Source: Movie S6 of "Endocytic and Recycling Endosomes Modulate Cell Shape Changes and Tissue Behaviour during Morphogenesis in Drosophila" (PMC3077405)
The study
The authors use dominant negative forms of Rab5 (to block endocytosis) and Rab11 (to block recycling) in Drosophila embryos, and ask what each process does during dorsal closure, the stage concerned with a gap in the dorsal epidermis that is initially filled by a second epithelium, the amnioserosa.

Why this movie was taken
It is the live-imaging test of blocking Rab11 in the amnioserosa only, for comparison with wild type embryos. Dominant negative Rab11 is expressed with an amnioserosa GAL4 driver. Ubiquitously expressed DE-Cadherin-GFP (shown in grey) marks the apical cell membranes, so it outlines cells in both tissues. Single panel; the embryo was mounted with its dorsal side against the glass and imaged by confocal microscopy at 24°C. About 50 z-sections, 1 µm apart, were collected every 2 min. The printed clock runs from 0 to 194 min. Scale bar 50 µm.

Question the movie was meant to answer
When Rab11 is blocked in the amnioserosa, what do the cell outlines look like, and how do the cells and the tissue change over time?

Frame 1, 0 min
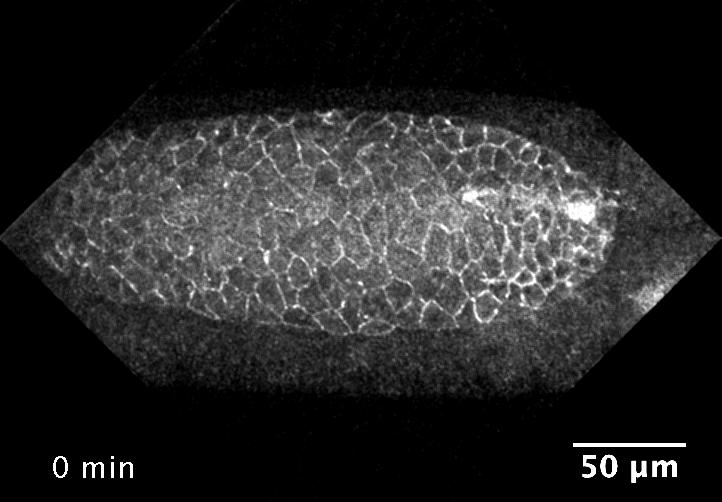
Dorsal closure joins two epithelia held together by E-cadherin junctions: the amnioserosa, a sheet of large flat cells over the dorsal gap, and the lateral epidermis around it. In wild type, amnioserosa cells contract their apices in actomyosin pulses and shrink, an actin cable tightens along the epidermal leading edge, and the two flanks zip together from the ends of the opening. These cells must also keep resizing their membranes and junctions. Endocytosis removes cadherin and membrane, while Rab11 recycling endosomes return them to the surface. Dominant negative Rab11 in the amnioserosa tests whether that return is needed there, with the epidermis not directly targeted.

At the start, the dorsal surface is still broadly open and covered by the amnioserosa, an oval sheet about 250 µm long and 100 µm wide. Its smooth margin against the dim epidermis can be followed along both flanks. Most of its cells are broad polygons about 12-15 µm across; smaller, more strongly outlined cells pack the end at right, inside the same margin, so they are probably compact amnioserosa cells near the corner. DE-Cadherin-GFP traces most borders of the large cells, but faintly and unevenly, with apparent breaks and scattered bright spots. This could reflect reduced cadherin return, though weak signal over the curved, yolk-filled embryo could look similar. The borders that can be followed are gently curved or straight, whereas the control embryo's amnioserosa at a similar length has many zigzag borders and cells stretched across the sheet. The sheet is intact, with no tears visible.

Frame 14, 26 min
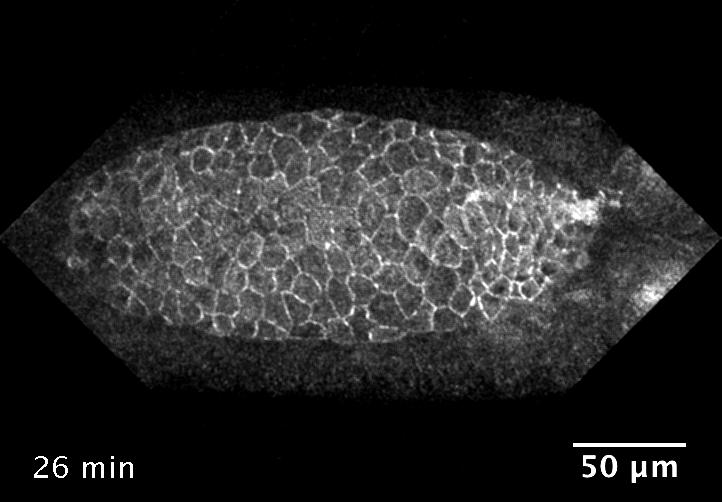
The amnioserosa is still holding together and has begun to withdraw slowly from its ends, while its width has hardly changed. The sheet shortens from roughly 250 to 230 µm but stays about 100 µm wide, and its right end tapers as its margin draws inward. Both flanks shift 2-4 µm in the same direction, so the embryo is probably rolling or drifting slightly. The shortening could be early closure at the corners of the opening, although a small tilt could contribute.

The small, strongly outlined cells at the right end keep their place inside the smooth oval margin they share with the large cells.

DE-Cadherin-GFP now traces some central cells a little more completely, as polygonal to rounded outlines, although gaps remain; some of the initial breaks therefore probably reflected focus or weak signal rather than lost junctions. No tears appear and most cells remain broad: blocking Rab11 has not abolished adhesion, and there is no clear sheet-wide apical contraction yet.

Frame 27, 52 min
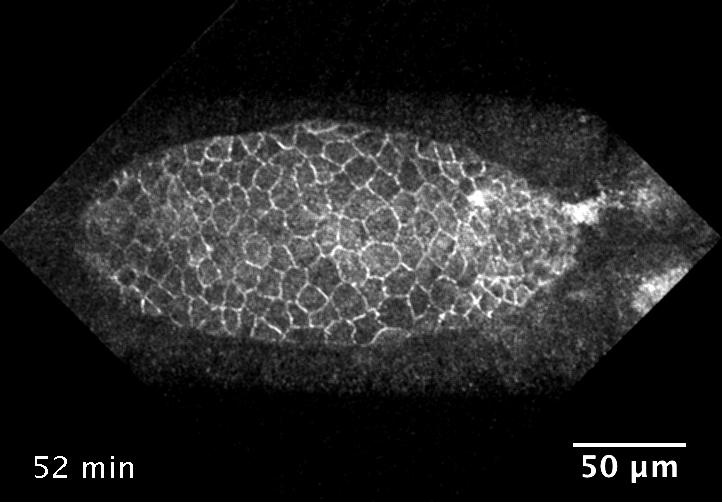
The amnioserosa is still shortening from both ends but barely narrowing: it goes from about 235 to 218 µm long, while its width stays near 100 µm. Both tips draw inward gradually, so tilt alone is a less likely explanation for the shortening. Both flanks, however, shift a few micrometres the same way, so the embryo is probably rolling slightly. The shortening probably comes from local contraction at the corners, zipping, or both, but no epidermal seam is resolved well enough to tell.

Near the right corner, the amnioserosa cells become more tightly packed, and their cadherin outlines merge into a dense, irregular mesh. This fits apical shrinkage there, although tissue curving away from the focal plane would also crowd the outlines. Central cells are still broad, with a typical apex near 120 µm², so contraction looks limited; but the control embryo's central cells are nearer 160 µm² when its sheet has this length.

DE-Cadherin-GFP traces many central borders as sharp, continuous and nearly straight lines around rounded cells, and no holes open. The control's zigzag, transversely stretched outlines are missing, as expected if blocked recycling leaves less surplus border, though higher tension could also straighten them. Blocking Rab11 still leaves junctions that hold the sheet together, perhaps through residual recycling or newly made cadherin, which this reporter cannot distinguish.

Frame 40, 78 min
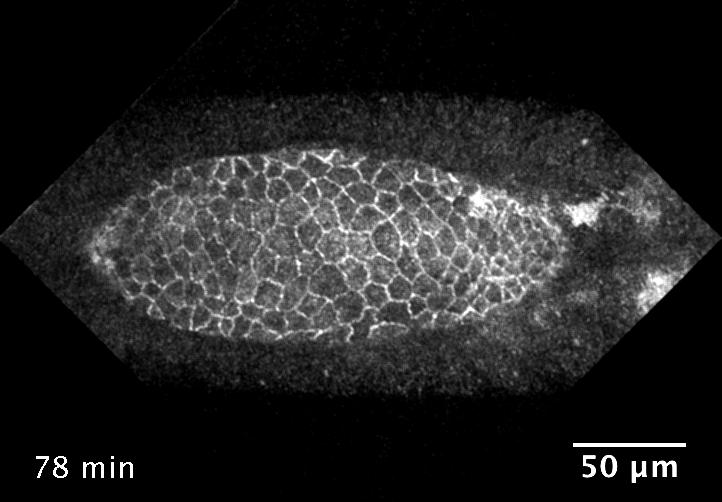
Closure has now spread from the corners to the flanks: the amnioserosa narrows steadily from about 100 to 86 µm, while its length falls only slightly, to about 213 µm. Nearly all the narrowing comes from one flank. The opposite margin stays almost still rather than moving outward, so rolling alone would not explain it, though it could exaggerate the asymmetry.

The exposed sheet has lost roughly 12-16% of its area without tearing, and the typical central apex shrinks by a similar share, from about 120 to 100 µm², so modest apical contraction is widespread and can account for most of the loss. Some flank cells could also be slipping beneath the advancing epidermis; the dim leading edge leaves this open. Pulsing of single cells cannot be judged here.

DE-Cadherin-GFP forms mostly continuous, fairly straight polygonal borders, so these Rab11-blocked cells remain joined. In other amnioserosa work straight junctions tend to carry more tension than ruffled ones (PMC10775355), but straightness here could also come from having little spare membrane. The right-corner mesh now resolves into small separate polygons, so its earlier disorder was probably partly focus, but the cells there are genuinely compact.

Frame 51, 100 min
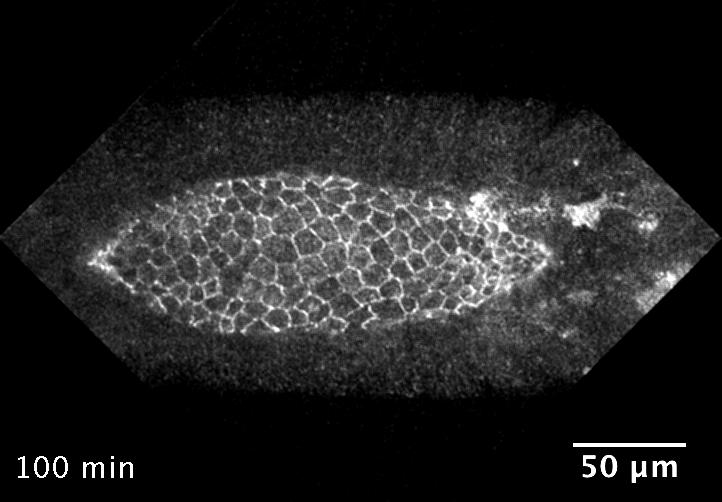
Closure is now a whole-tissue process: both flanks advance and both corners sharpen, turning the oval amnioserosa into an eye shape. Its width falls from about 85 to 70 µm, slightly faster than before, while its length drops only to about 206 µm. The previously still flank now moves inward by about 4 µm, against about 11 µm opposite, so rolling cannot account for the narrowing.

The blunt ends becoming acute corners fits the start of zipping, with the epidermal flanks converging there. The dim epidermis still shows no seam, so this remains an inference. The control embryo already has a seam tens of micrometres long at one end when its sheet is this wide, so here the opening closes as a longer, more slender slit.

The exposed sheet loses roughly a quarter of its area. The typical central apex falls from about 100 to 85 µm², so contraction supplies much of this, and some cells at the faster flank flatten along the margin, probably compressed or partly covered by epidermis. DE-Cadherin-GFP borders stay mostly continuous and fairly straight, without tears. So far, then, Rab11-blocked cells remove apical area while keeping adhesion, and their apices are close in size to control ones at the same sheet width.

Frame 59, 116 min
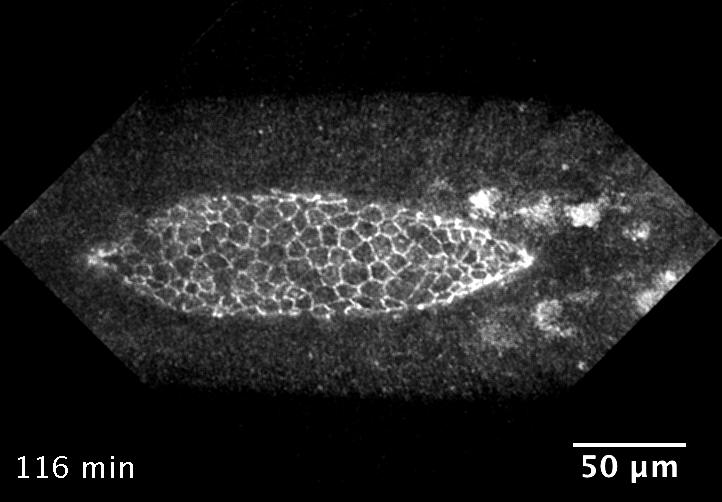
Closure is speeding up and is now symmetrical. The two flanks advance about 8 µm each, narrowing the amnioserosa from about 70 to 54 µm, roughly 1 µm/min against 0.7 before. The earlier one-sidedness was therefore not a lasting failure of one flank.

The right corner withdraws about 8 µm and its margins straighten into a sharp wedge outlined by dense DE-Cadherin-GFP. This fits a taut epidermal boundary and zipping, although crowded or steeply tilted junctions would also brighten the edge. At the left corner, the resolvable cells draw back from a bright spot that stays in place, possibly a newly closed seam or cells tucked under.

The exposed sheet loses about a quarter of its area. Interior cells remain mostly compact polygons, their typical apex falling by about a fifth, to near 70 µm², while cells along the flanks flatten into slivers parallel to the margin, so apical contraction does much of the work and covering by epidermis probably adds to it. Borders stay connected without tears: Rab11-blocked cells still sustain shrinkage, perhaps because removing membrane needs less recycling than adding it. The pace is not exceptional: the control embryo narrows at up to about 1.6 µm/min.

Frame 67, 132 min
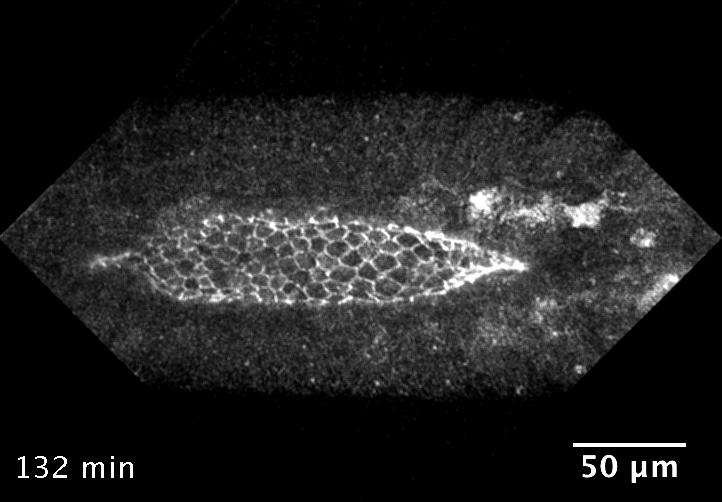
Dorsal closure now runs through clear zipping at the corners as well as narrowing. At the left corner, the stationary bright spot flagged earlier has drawn out into a DE-Cadherin-GFP line about 20-25 µm long, ahead of the retreating open sheet. This favours a fresh epidermal seam, though strongly pinched amnioserosa cells could contribute. The right-corner margins also merge over the last 10-15 µm.

The amnioserosa narrows from about 54 to 38 µm, still close to 1 µm/min, but one flank again moves nearly twice as far as the other, so the recent symmetry was temporary.

The exposed sheet loses over a third of its area, yet central cells shrink only modestly while fewer rows span it. Marginal cells are therefore probably contracting strongly or slipping under the epidermis, as occurs in wild type; faint outlines just outside one flank fit the latter. Borders remain connected, so Rab11-blocked cells still withstand this removal without tearing.

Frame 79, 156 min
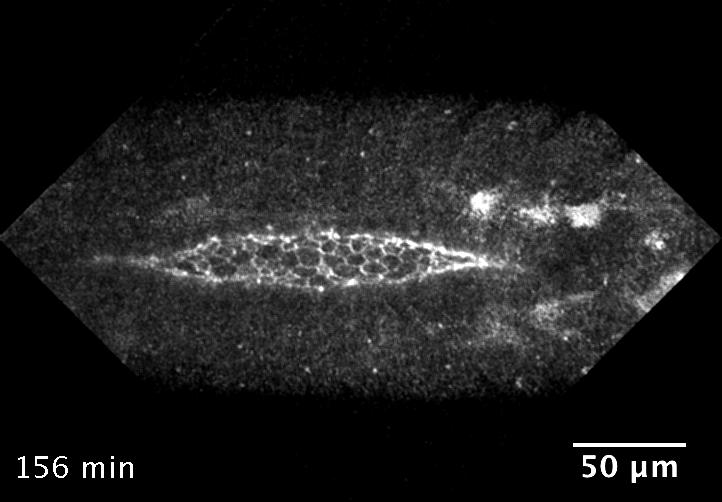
Zipping now adds visibly to dorsal closure, but lateral narrowing still removes most of the area even as it slows from about 1 to 0.6 µm/min. The amnioserosa goes from about 38 to 23 µm wide, a loss of some 40%, with both flanks advancing about 7 µm, while the open sheet shortens by less than 20%. The right corner retreats about 15 µm and the left about 10, leaving thin DE-Cadherin-GFP lines along the midline behind them. The left line lengthens and straightens as it dims, as expected if a seam is maturing and the amnioserosa cells beneath it are drawn inside, though epidermal cells remain unresolved.

The exposed sheet loses about half its area. Rows across the middle fall to about three or four, and the typical apex drops from near 55-60 to about 40 µm², so contraction is now a large part of the loss, with fewer exposed cells making up the rest. Shrinkage is patchy: several central cells are still roughly 10 µm wide beside small, brightly outlined ones, and some borders look bent or spotted. Unevenly contracted cells with surplus junctional membrane could produce this, as could crowding. The sheet stays connected, so Rab11 block has not stopped late closure.

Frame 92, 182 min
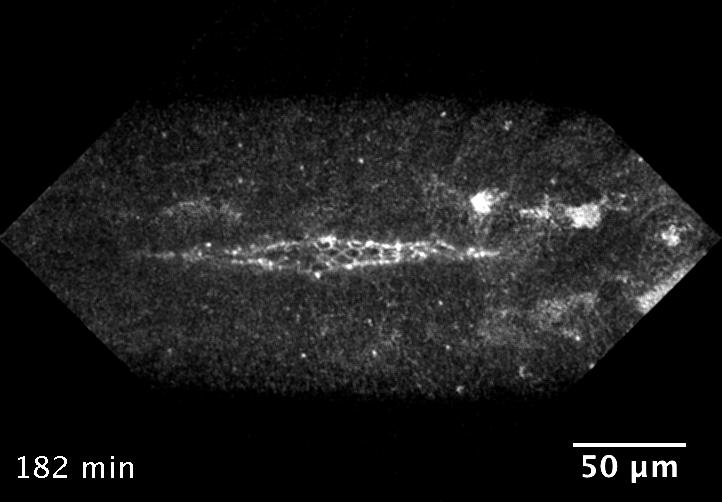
The last amnioserosa is being closed over by the converging flanks and by zipping together. The open sheet shortens from about 140 to roughly 100-110 µm, almost all of it at the left corner, a loss of about a quarter. Narrowing slows to about 0.4 µm/min but still takes the width from about 23 to 14 µm, a larger share. Thin DE-Cadherin-GFP lines persist along the midline beyond both corners, consistent with new seams, although no matched epidermal cells are resolved. One flank moves more than the other, but the seam shifts the same way, so some of that asymmetry is probably tissue drift.

Only two or three rows of amnioserosa cells now span the middle. The surviving cells stay polygonal at first, then flatten into small, lengthwise outlines, probably squeezed between the flanks as neighbours contract or slip beneath them. Toward the left corner, outlines dim and blur together, as expected if cells sink out of the surface, though lost focus would look similar. Margins look beaded, possibly bunched junctions, but no tear opens: Rab11-blocked cells remain connected almost to the end.

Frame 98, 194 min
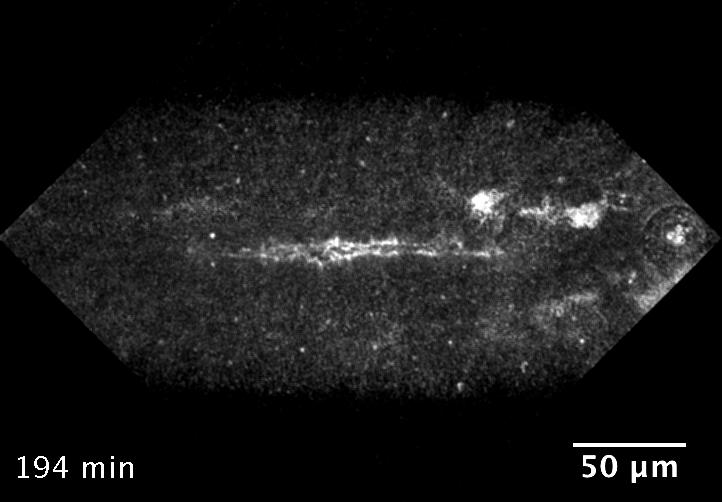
The last amnioserosa cells are leaving the dorsal surface as the flanks squeeze together, so closure is nearly complete but not fully sealed. The opening narrows from about 14 to 9-10 µm at its widest. Most of this movement comes from one flank while the other stays almost still. In the middle, two or three rows of polygons flatten over the first 6-8 minutes, then collapse into a dense DE-Cadherin-GFP tangle with only a few tiny outlines. The cells are probably contracting and sinking beneath the epidermis, though overlapping junctions could hide survivors. The control embryo's last strip passes through a similar dense tangle at this width, so the tangle is not by itself a sign of Rab11 block.

Toward the right, the two margins run nearly parallel, about 4 µm apart with few cells visible between them, so zipping there lags behind lateral convergence. At the left, the midline line fades over some 30 µm, perhaps through seam maturation, cell internalization or lost focus.

No tear opens. With Rab11 blocked, amnioserosa cells still shrink and stay attached almost to the end.

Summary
Dorsal closure brings two epidermal flanks together over the amnioserosa, whose E-cadherin junctions hold its cells together while they lose apical area. Here the amnioserosa also expresses dominant negative Rab11. At 0 min it covers a broad oval about 250 µm long and 100 µm wide. Until about 52 min it draws in mainly from its ends. The flanks then advance, slowly and one-sidedly at first, and the width falls to about 54 µm by 116 min and 23 µm by 156 min. Narrowing peaks near 1 µm/min between about 100 and 132 min. From about 132 min, midline DE-Cadherin-GFP lines behind the corners suggest zipping, but narrowing still removes a larger share than shortening does. The typical central apex shrinks from about 120 µm² at 52 min to 70 at 116 min and 40 at 156 min. By 194 min a narrow, tangled strip about 10 µm wide remains, and no tear opens. Apical contraction and loss of cells from the surface both contribute; actin cable, pulsing and epidermal seam matching are not resolved.

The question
Rab11-blocked amnioserosa cells have nearly straight, polygonal to rounded outlines as soon as they are well resolved (38-52 min). The control embryo begins with wavy, zigzag borders around cells stretched across the sheet, and smooths them only later. When the two sheets have the same length, about 215 µm, blocked cells are smaller (about 120 against 160 µm²) and the sheet narrower (about 98 against 122 µm); at the same width the apices are similar. So early cells look as if they lack the spare border and size of control cells, fitting a need for recycling to add or return membrane before contraction. Contraction itself proceeds: from a length of about 215 µm, both embryos take roughly 140 min to reach a 10 µm slit, although the blocked one narrows more slowly at its peak (about 1 against 1.6 µm/min). Borders become beaded and crowded late (156 to 194 min), and the final tangle also occurs in the control. This is one embryo of each kind; the movie cannot show how completely Rab11 was blocked, or whether cadherin recycling fell. The patchy outlines at 0 min were probably partly weak signal.

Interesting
First, the early smooth outlines. Less surplus membrane or higher tension could explain them; in other amnioserosa work, straight junctions recoil faster when cut than ruffled ones (PMC10775355), and blocking endocytosis with dominant negative Rab5 leaves junctions increasingly ruffled (PMC6291457). Fairly sure of the shape, unsure of the cause. Test: measure border length over straight-line distance in several stage-matched embryos, then laser-cut borders and measure recoil.

Second, between 116 and 156 min the open sheet loses about two thirds of its area, while the typical apex falls by about 40% and the number of resolvable cells halves. Contraction alone does not account for it. Normally about a tenth of amnioserosa cells ingress, with more lost at the corners and beside the epidermis (PMC10775355). Fairly sure of the mismatch, less sure of the route. Test: track cells in three dimensions with membrane and nuclear markers.

Third, the opening closes as a longer, more slender slit than in the control, which already has a seam at one end when about 97 µm wide; here clear midline lines appear only near 38 µm. The narrower starting sheet, or weaker zipping, could produce this. Tentative, from single embryos. Test: plot length against width for many embryos and image actin at both corners.

